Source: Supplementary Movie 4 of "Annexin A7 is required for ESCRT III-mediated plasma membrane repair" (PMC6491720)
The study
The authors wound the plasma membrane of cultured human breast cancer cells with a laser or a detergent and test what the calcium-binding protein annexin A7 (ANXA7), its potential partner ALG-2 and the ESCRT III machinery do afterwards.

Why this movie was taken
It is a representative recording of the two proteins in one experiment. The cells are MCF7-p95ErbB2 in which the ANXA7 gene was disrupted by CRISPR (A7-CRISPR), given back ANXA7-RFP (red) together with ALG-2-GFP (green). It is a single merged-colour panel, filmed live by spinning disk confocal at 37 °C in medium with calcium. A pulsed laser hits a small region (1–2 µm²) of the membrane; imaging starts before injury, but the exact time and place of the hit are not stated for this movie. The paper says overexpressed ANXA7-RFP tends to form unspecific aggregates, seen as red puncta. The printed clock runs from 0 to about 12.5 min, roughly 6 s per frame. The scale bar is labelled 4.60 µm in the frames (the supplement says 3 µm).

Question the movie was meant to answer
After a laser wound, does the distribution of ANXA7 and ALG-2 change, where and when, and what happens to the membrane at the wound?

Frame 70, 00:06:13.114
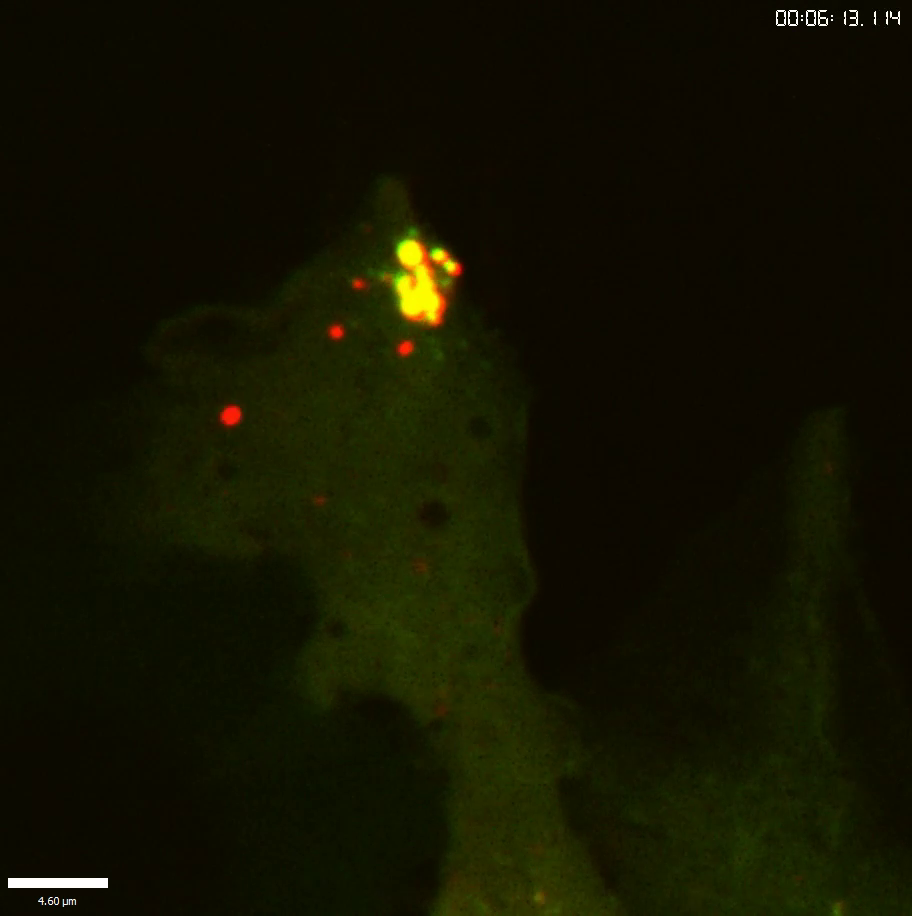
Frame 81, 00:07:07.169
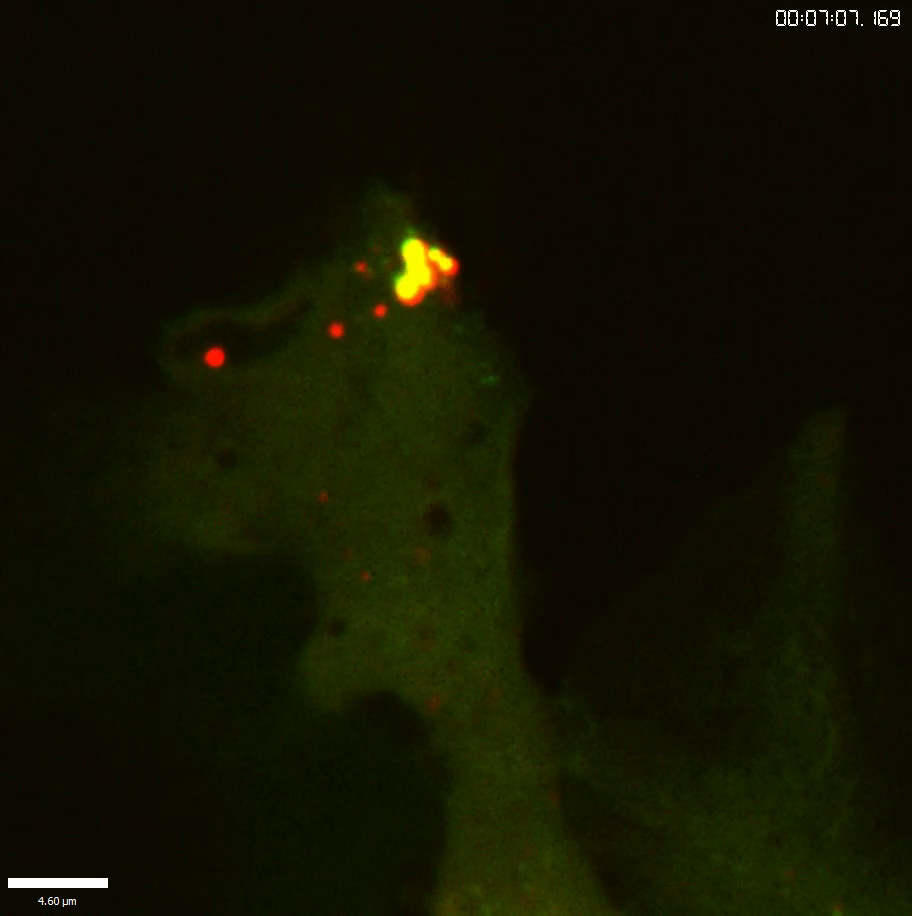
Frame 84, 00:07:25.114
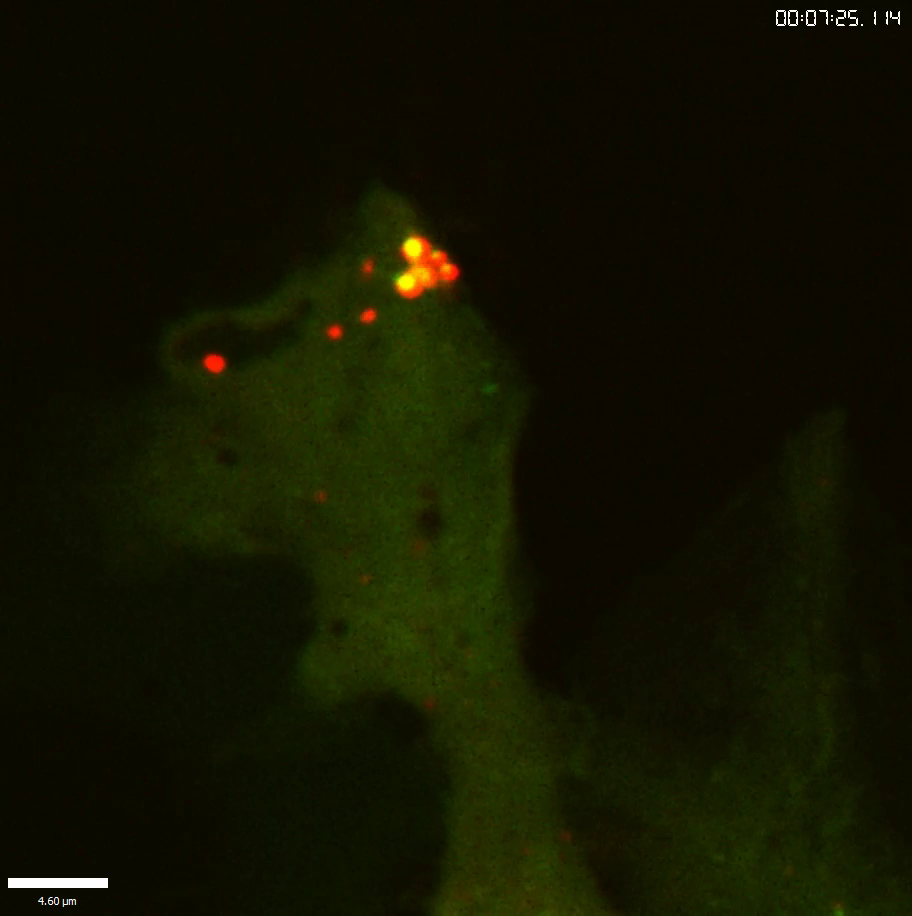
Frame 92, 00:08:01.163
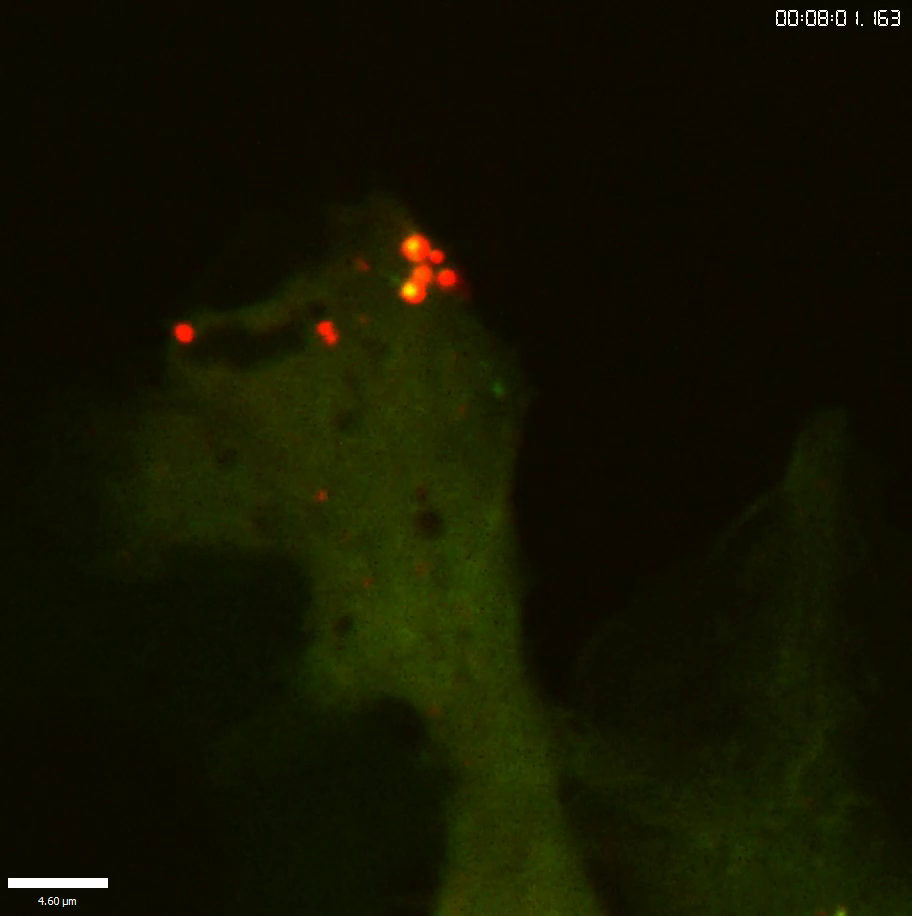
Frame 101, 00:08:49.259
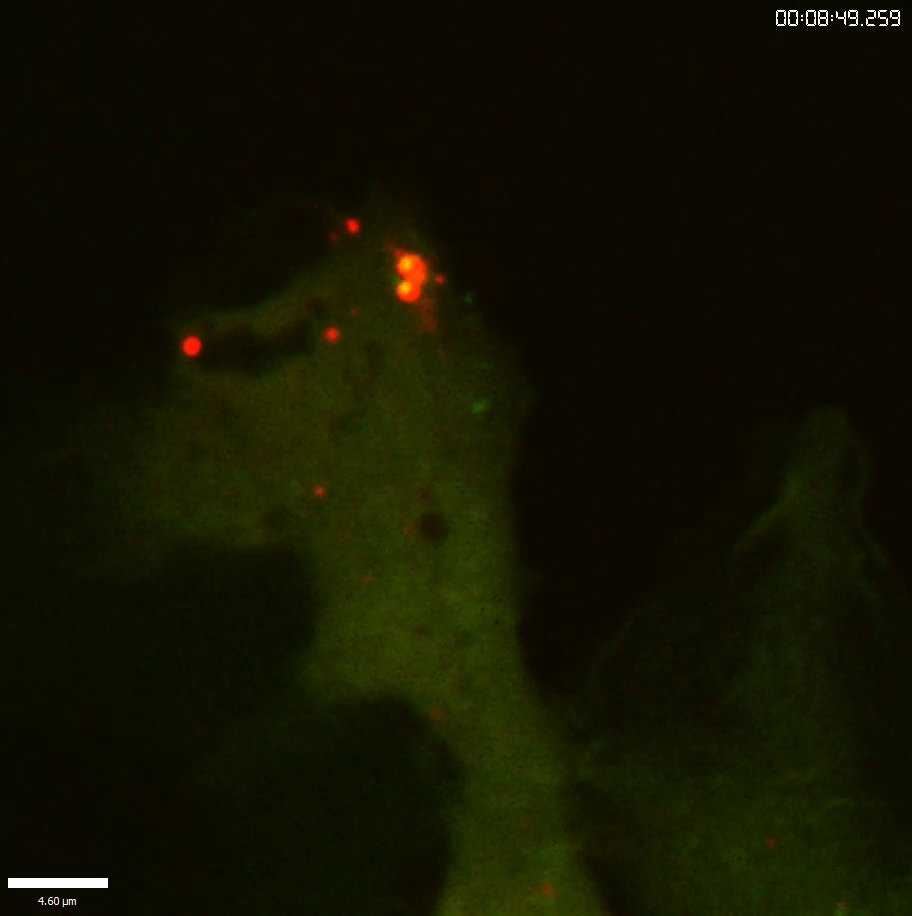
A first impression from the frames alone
ALG-2 leaves the cluster almost in one step while ANXA7 stays, and the cytosolic ALG-2 pool rises as it does. Frames: at 439 s most of the cluster still holds both proteins, by 445 s much of it is mainly ANXA7, and by 463-481 s only ALG-2 remnants remain. Diffuse ALG-2 in the lamella and stalk looks higher from 445 s. Earlier, during peak loading, the cytosol looked depleted. Inference: the cluster acts as a sink holding a large share of the cell's ALG-2 and frees it within seconds. Resealing, calcium clearance or disassembly of an ALG-2 complex could cause this. The separation shows ANXA7 does not need bound ALG-2 to stay.

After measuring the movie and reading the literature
ALG-2 leaves the wound cluster before annexin A7
About seven minutes into the recording, the calcium sensor ALG-2 suddenly lets go of the membrane clump in a wounded cell and spreads back through that cell, while its partner annexin A7 stays on the clump longer and only partly follows.

What could not be tested comes first. There is no calcium or entry dye, so the trigger is inferred; and the saturated cluster does not let mass be balanced: the summed cytosolic gain is about twice the fitted loss.

The first reader saw ALG-2 leave the wound cluster near 440 s and the cytosol brighten. Both are real. In one 6 s step the share of the ANXA7-bright cluster that is also ALG-2-bright falls from 0.82 to 0.52, and by frame 88 to 0.21. Separate beads dim together while red stays bright in place. Unloading starts slowly near 427 s and has a tail of about 35 s, so 'almost in one step' is a little strong.

The proposed refutation fails. Cytosolic green rises about 30% near the cluster while the neighbour and background hardly change. The rise also travels, with half-rise at 440 s at 5 um and 448 s at 22 um, as release from a local source would give and rescaling would not.

One part needs correcting: ANXA7 does not simply stay. Cytosolic red rises too, several seconds later near the cluster and more than 10 s later at 18-22 um, and is still climbing as green falls.

How general is it? ALG-2 release with cytosolic gain appears in 3 of 4 scoreable cells. In the neighbour all 8 measured ALG-2 puncta collapse in one interval, but only 3 of 8 keep their ANXA7 a little longer; 5 of 8 lose both together. Its diffuse red still lags. Movie 5 shows a slower, partial exchange, red later in 5 of 5 regions, but bleed-through is possible and the cluster's green partly rebuilds. Movie 1 shows no release in 5 min. So clear ordering is limited to two cells of one movie.

A calcium fall after resealing is the likeliest trigger: separate beads unload almost together, and ALG-2 membrane binding needs calcium in vitro. Calpain or ESCRT-driven disassembly remains open.

The source paper describes the complex as shed and plots intracellular signals falling, together in Fig. 4b and abruptly for ALG-2 in Fig. 4e. I found no report of the return to the cytosol or of the order. Reversible ALG-2 relocation with calcium is already known in outline. What is left as new is a case: in this cell ALG-2 is returned from the wound assembly before its annexin partner, so loss of signal at a wound is not by itself proof of shedding.

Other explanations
1. Rescaling or gain change: against, neighbour and background flat and the rise travels; 0.02.
2. Focus or bead movement: against, red beads stay bright in place while green dims, and this cannot give a travelling cytosolic gain; 0.03.
3. GFP bleaching or quenching: against, signal reappears in the cytosol; 0.02.
4. Shedding of the cluster: for, the paper reports shedding in these cells and some slower red loss could be that; against, green goes to the cytosol and red beads remain; for the green step 0.03.
5. ESCRT/VPS4- or calpain-driven disassembly rather than calcium fall: not excluded. Calpains cleave annexin A2 and dismantle scabs (PMC11398502); cutting the ANXA7 N-terminus could free ALG-2. Against: neighbour puncta collapse in one 6 s step and RFP also returns to the cytosol; 0.25.
6. Persisting red is ANXA7-RFP aggregate rather than retained repair protein, or mobile red spots drifting in: for, the paper reports aggregates and only 3 of 8 neighbour puncta keep red; against, main-cluster red was recruited with ALG-2, and diffuse red lags; 0.2 for a major contribution.

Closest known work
Nearest opened: PMC6491720 (source): same cells and proteins, co-accumulation and loss of intracellular signal read as shedding. Left as new: the loss here is a return to the cytosol, and ALG-2 goes before ANXA7.
PMC5037681 (passages; ALG-2 review): cites La Cour 2007, 'ALG-2 oscillates in subcellular localization, unitemporally with calcium oscillations', known to me only by that title; reversible ALG-2 relocation with calcium, so reversibility itself is not new. Left: at a wound assembly, relative to ANXA7.
PMC9436306 (passages): calcium-dependent ALG-2 membrane binding in vitro, abolished by EGTA pre-incubation; not release in cells.
PMC10907313 (passages): direct ALG-2 membrane binding; no wound unloading found.
PMC11398502 (passages): calpains dismantle annexin A2 scabs; different proteins, ends in vesicle secretion.
PMC13486606 (passages): sorcin/ANXA11 pathway; recruitment.
PMC10860759 (passages): ANXA7 reaches damaged lysosomes without ALG-2; recruitment.
PMC8755444, PMC6150531 (passages): ALG-2 in repair; no release order found.
The original ALG-2 wound papers (Scheffer 2014, Jimenez 2014) were not opened and could hold this.

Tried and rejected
Gain change and focus (controls flat). Bleed-through as the source of red cytosolic gain in the main movie (red still rises while green falls); not excluded in Movie 5. A diffusion model gave no output and is not used. Movie 1 (tags swapped): ALG-2-RFP and ANXA7-GFP both remain bright at the wound to 5 min and cytosol falls, also in an unwounded cell through bleaching, so it counts against a general rule over that time. Movie 3: cell shape changes too much. Movie 2, an artificial membrane, not opened.

